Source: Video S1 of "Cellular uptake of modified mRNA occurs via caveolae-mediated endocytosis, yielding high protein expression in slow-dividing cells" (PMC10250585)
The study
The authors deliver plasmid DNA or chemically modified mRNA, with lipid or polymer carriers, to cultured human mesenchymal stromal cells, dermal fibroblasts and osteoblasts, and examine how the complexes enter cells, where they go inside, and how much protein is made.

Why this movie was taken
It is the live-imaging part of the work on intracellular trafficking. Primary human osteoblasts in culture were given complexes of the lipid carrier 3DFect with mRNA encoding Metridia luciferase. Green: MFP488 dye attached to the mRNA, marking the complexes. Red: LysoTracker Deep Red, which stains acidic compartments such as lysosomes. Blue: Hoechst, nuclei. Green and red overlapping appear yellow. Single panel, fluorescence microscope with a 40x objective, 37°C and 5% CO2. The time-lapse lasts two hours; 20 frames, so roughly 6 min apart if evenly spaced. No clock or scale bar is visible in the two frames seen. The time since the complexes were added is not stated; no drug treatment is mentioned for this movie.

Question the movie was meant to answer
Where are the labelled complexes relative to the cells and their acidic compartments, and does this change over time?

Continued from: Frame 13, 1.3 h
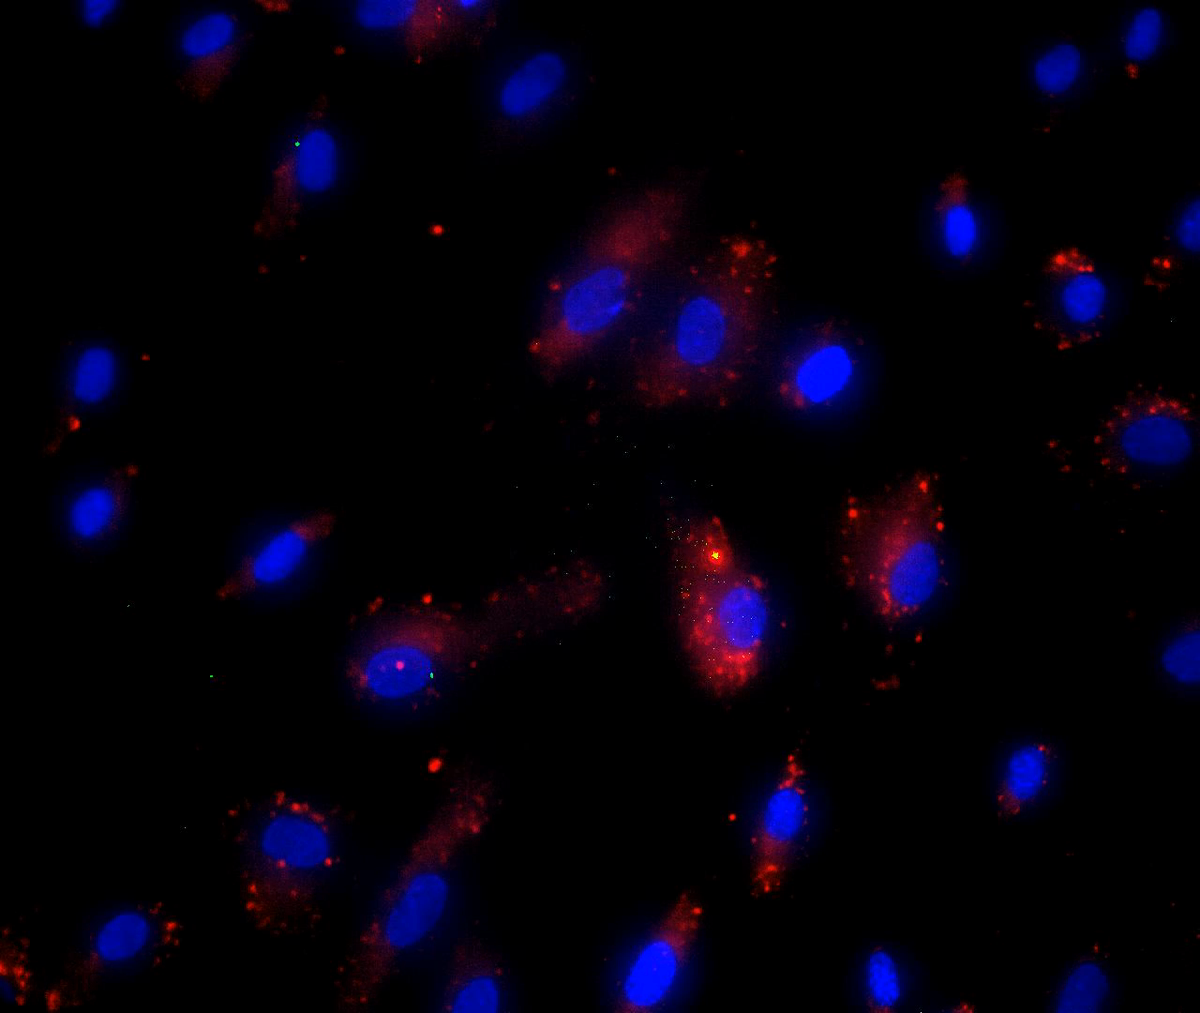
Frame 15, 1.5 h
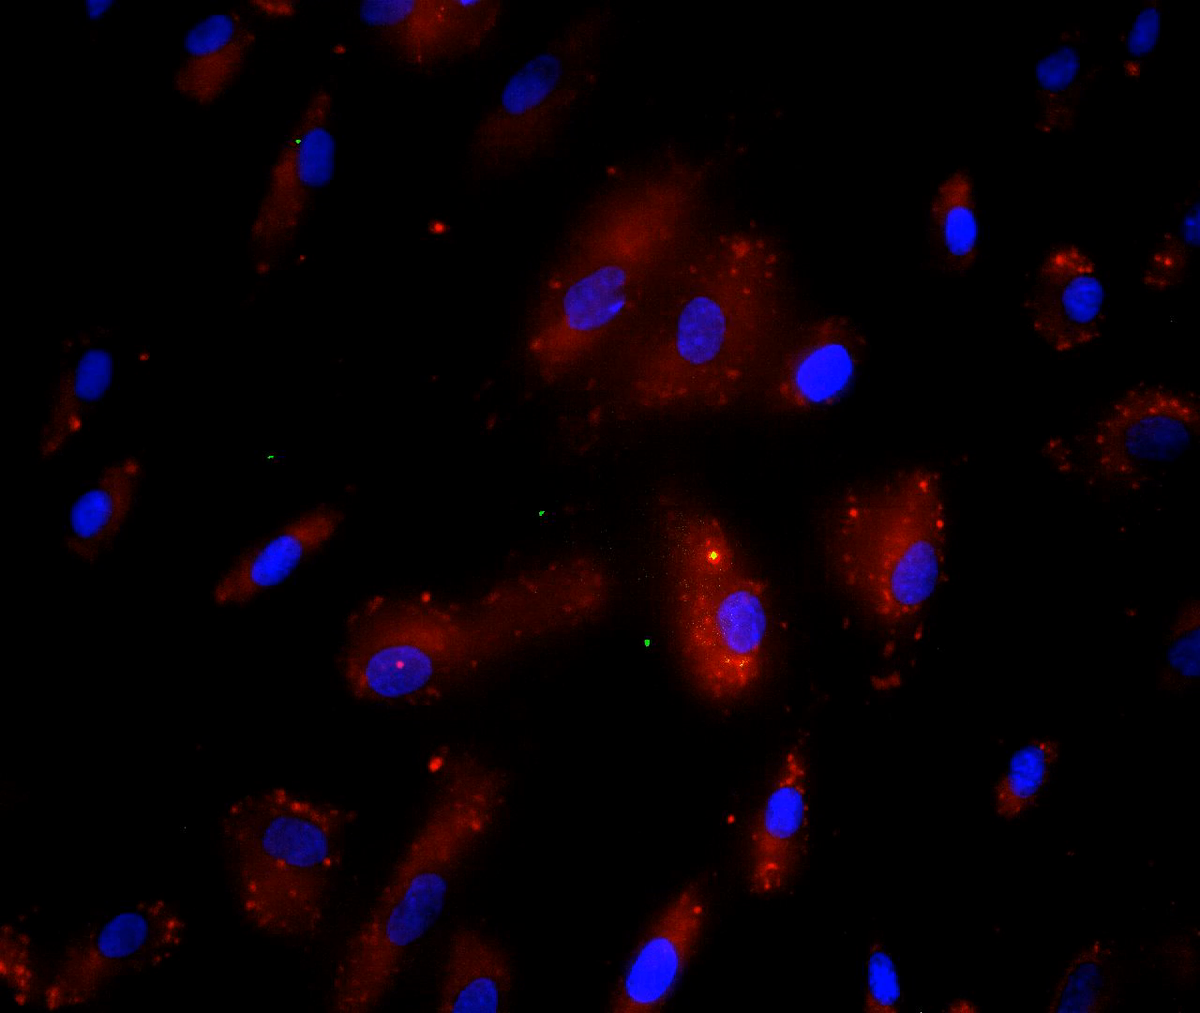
The osteoblasts still take up few visible complexes, and those that are free seem to move rather than stay bound. At 1.4 h two bright MFP488 complexes lie in gaps, and by 1.5 h three lie in gaps at different positions, so they are probably drifting in the medium or settling briefly on the dish. The complex at the neighbouring cell's nuclear edge disappears at 1.4 h, so its contact may have been loose or only apparent. By contrast, the one beside the elongated osteoblast's nucleus remains.

In the most acidic cell, the core positive for both MFP488 and LysoTracker persists while the specks around it fade, which further separates it from background. It remains a single candidate for lysosomal cargo, with autofluorescent material still possible.

LysoTracker becomes more diffuse in nearly every cell as its puncta lose contrast. Leaking lysosomes could look like this, but the shared timing, earlier reversals and narrowing nuclear halos favour a focus or exposure change.

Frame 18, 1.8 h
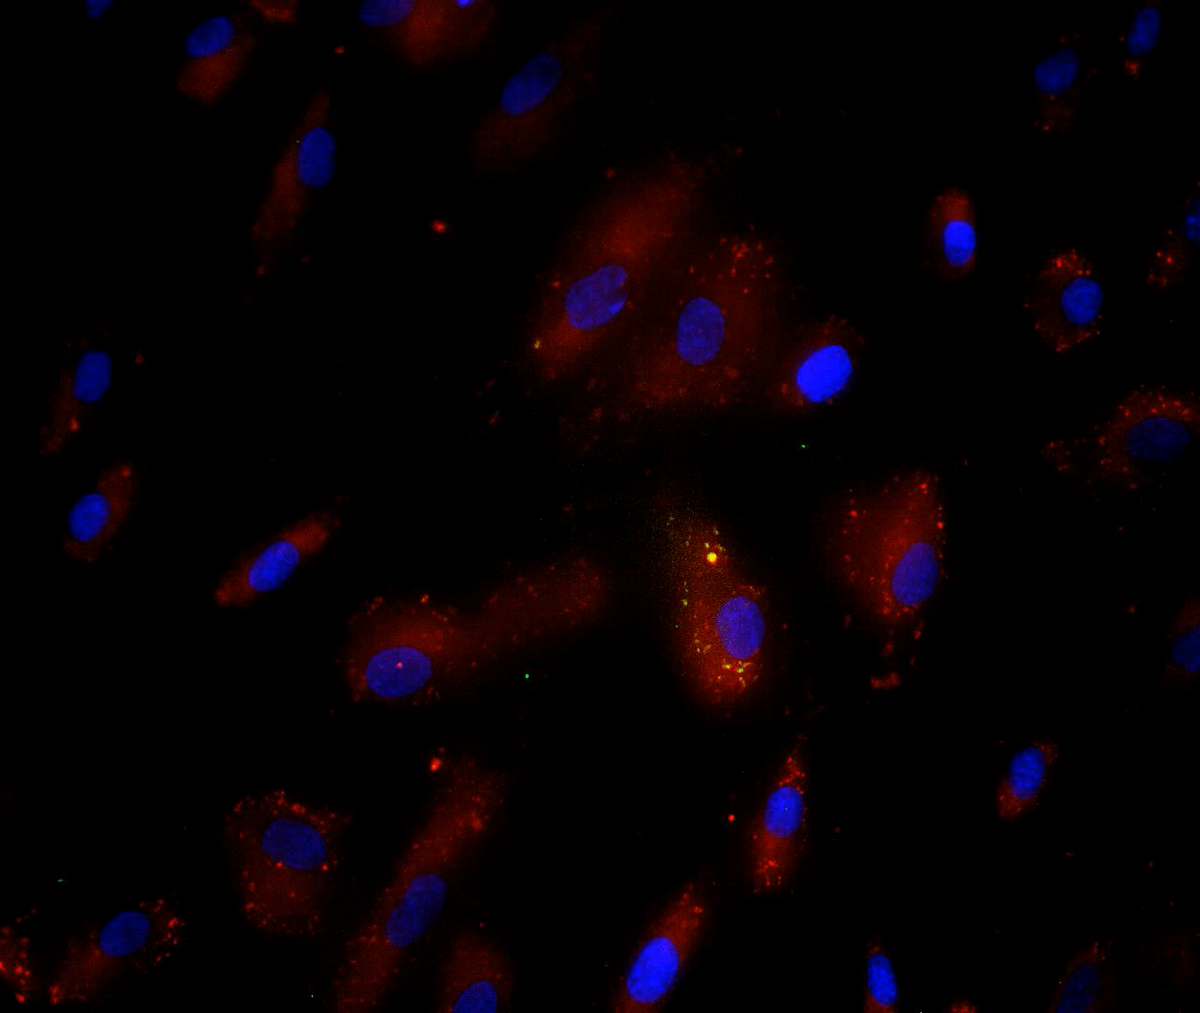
The most acidic osteoblast now gives the strongest candidate for cargo in acidic compartments, although it may not have just arrived. At 1.6 h only a few of its vesicles hint at MFP488, but by 1.7 h many around its margin and below the nucleus carry both MFP488 and LysoTracker, and they persist at 1.8 h with the large body. A vesicle at the edge of an upper spread cell also becomes double-positive. At 1.7 h vesicles sharpen in many cells, and MFP488 also rises, by a similar proportion, in a LysoTracker-bright body beside another cell and in a dot over a second nucleus. Focus or higher detection gain therefore probably revealed signal already present. Other bright vesicles lack MFP488, arguing against simple LysoTracker bleed-through, but this cell's lysosomes could be autofluorescent; lipofuscin sits in lysosomes of human stromal cells, whose autofluorescence rises with senescence (PMC6376004).

The complex beside the elongated osteoblast's nucleus, in place since 0.3 h, nearly vanishes by 1.7 h, so it may have detached, lost dye or left focus. Gap complexes keep changing position, consistent with drifting. A small spindle cell near the upper edge creeps along with its nucleus, so it remains motile.

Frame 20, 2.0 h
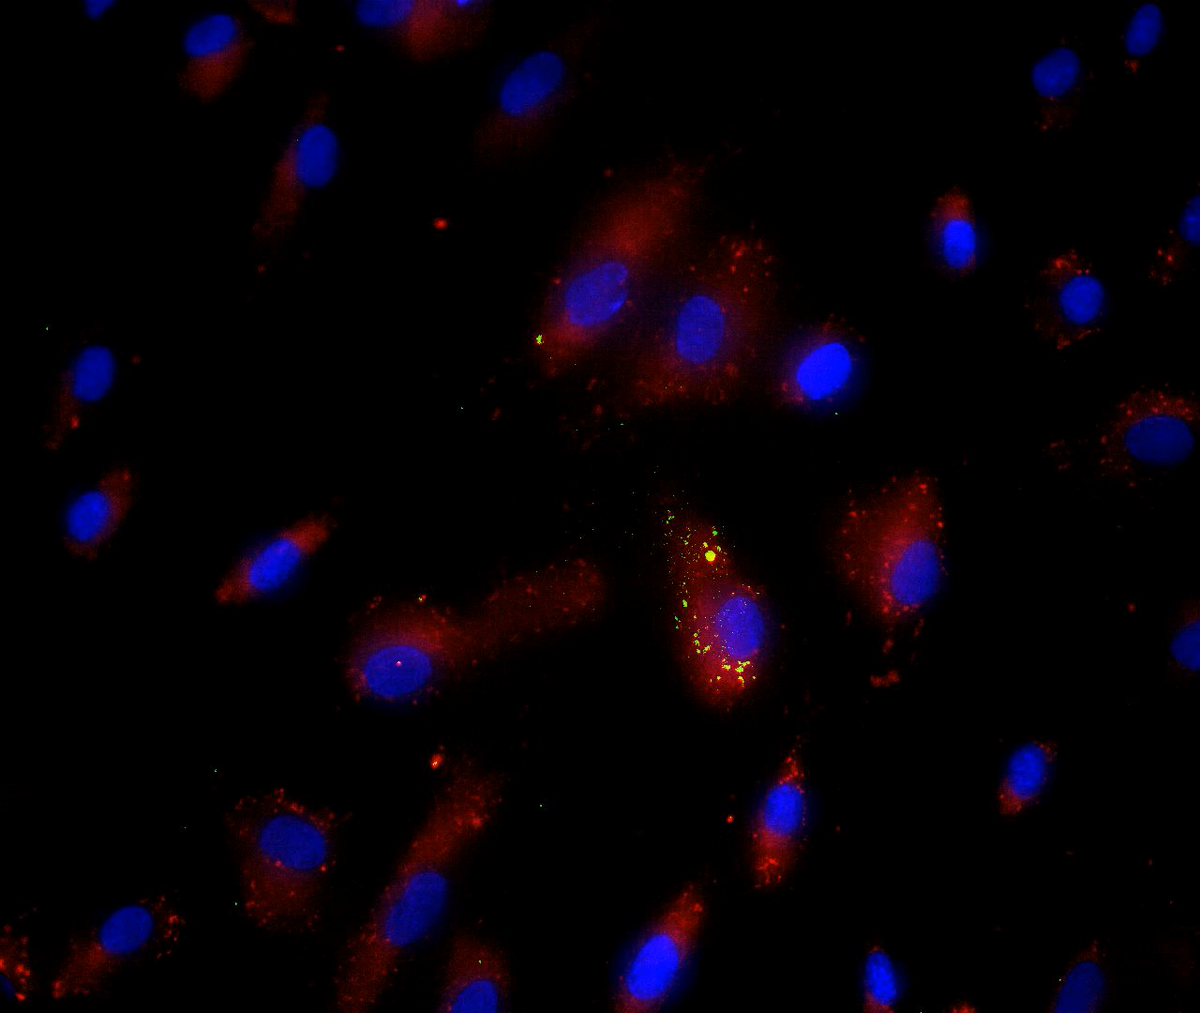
The most acidic osteoblast seems to be retaining MFP488 signal, possibly cargo, in its acidic vesicles. The same double-positive vesicles along its margin and below the nucleus stay nearly in place, as does the large body. Their MFP488 signal changes little at 1.9 h, then roughly doubles by 2.0 h. The vesicle at the edge of the upper spread cell brightens already at 1.9 h and again at 2.0 h. In the last step a LysoTracker-bright body beside another cell and a dot over a second nucleus gain MFP488 by a similar factor, and fine background specks return over the nucleus and gap. Higher detection gain or contrast explains this shared jump better than new arrival, and autofluorescence remains possible.

Some marginal vesicles now look MFP488-dominant. LysoTracker dips at 1.9 h but recovers by 2.0 h, so the shift comes from stronger MFP488 rather than lost acidity.

The two bright gap complexes vanish by 1.9 h, probably by drifting. Most osteoblasts still show no clear cargo. No diffuse MFP488 fills the cytosol, although a small escape would be invisible here.

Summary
These osteoblasts are offered lipid-packaged mRNA that, in other cells, is endocytosed, passes through acidifying endosomes, and is degraded unless it escapes. At 0.0 h, MFP488 complexes were sparse and mostly lay between the visible cell bodies. More appeared within about six minutes and held position, consistent with attachment to membrane, unseen margins or the dish. The fixed complexes then faded in place: of those seen at 0.1 h, little more than half were detectable by 0.4 h and about a quarter at 0.5 to 0.6 h, although acidic vesicles were still distinct. Nearly all the rest vanished at 0.7 h with a focal shift. Vesicles never regained their early sharpness, so focus, bleaching, detachment and dispersal all remain possible. Later gap complexes changed position between frames, as drifting ones would. One complex stayed at an elongated cell's nuclear edge from 0.3 to 1.6 h.

One strongly acidic osteoblast developed MFP488 signal in its large acidic body from about 0.9 h, then in many vesicles by 1.7 h, brighter still at 2.0 h. From 0.8 h its nucleus also moved away from that body, about 0.6 of a nuclear length by the end. LysoTracker rose and fell across the field, probably from focus or exposure changes. Cells stayed motile; no diffuse cytosolic MFP488 appeared.

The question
The movie answers partly. Early complexes are mostly separate from acidic compartments (0.0 and 0.4 h). Later, the strongest lasting MFP488 signal coincides with LysoTracker in one osteoblast, first in one body (0.9 to 1.5 h), then in many vesicles (1.7 to 2.0 h), plus a vesicle in an upper spread cell. The overall pattern therefore changes from separate complexes toward overlap, but in very few cells.

No complex could be followed from outside into a vesicle. At 1.7 and 2.0 h MFP488 rose by similar factors in acidic bodies of unrelated places, so detection changes explain much of the apparent increase. Arrival cannot be timed, autofluorescence remains possible, and the movie cannot show endosomal escape or intact mRNA.

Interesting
1. Signal is concentrated in the osteoblast that was most acidic at the start. High endolysosomal capacity could favour uptake or retention, or old lysosomes could be autofluorescent, as lipofuscin is in lysosomes of human stromal cells (PMC6376004). Fixed complexes fade while this signal emerges, which bleaching of dye plus rising detection gain over stable autofluorescence could also produce. Low confidence, with one cell. Test: image untreated and unlabelled-mRNA controls at fixed exposure and display range, then relate per-cell uptake to LysoTracker and luciferase protein.

2. That cell's large acidic body gains MFP488 between 0.8 and 1.2 h, while a comparably bright acidic body beside another cell does not, and its nucleus starts to move over the same period. Lysosome fusion during cell rearrangement could link them, or they may be coincident. Confident in the movement, low confidence in a link. Test: z-stacks with LAMP1, a membrane marker and an untreated control.

3. A LysoTracker-positive dot stays over another elongated osteoblast's nucleus throughout, moving with it. It may be a lysosome held in a nuclear groove or above the nucleus. Confident it persists, unsure of its depth. Test: confocal stacks with LAMP1 and lamin.

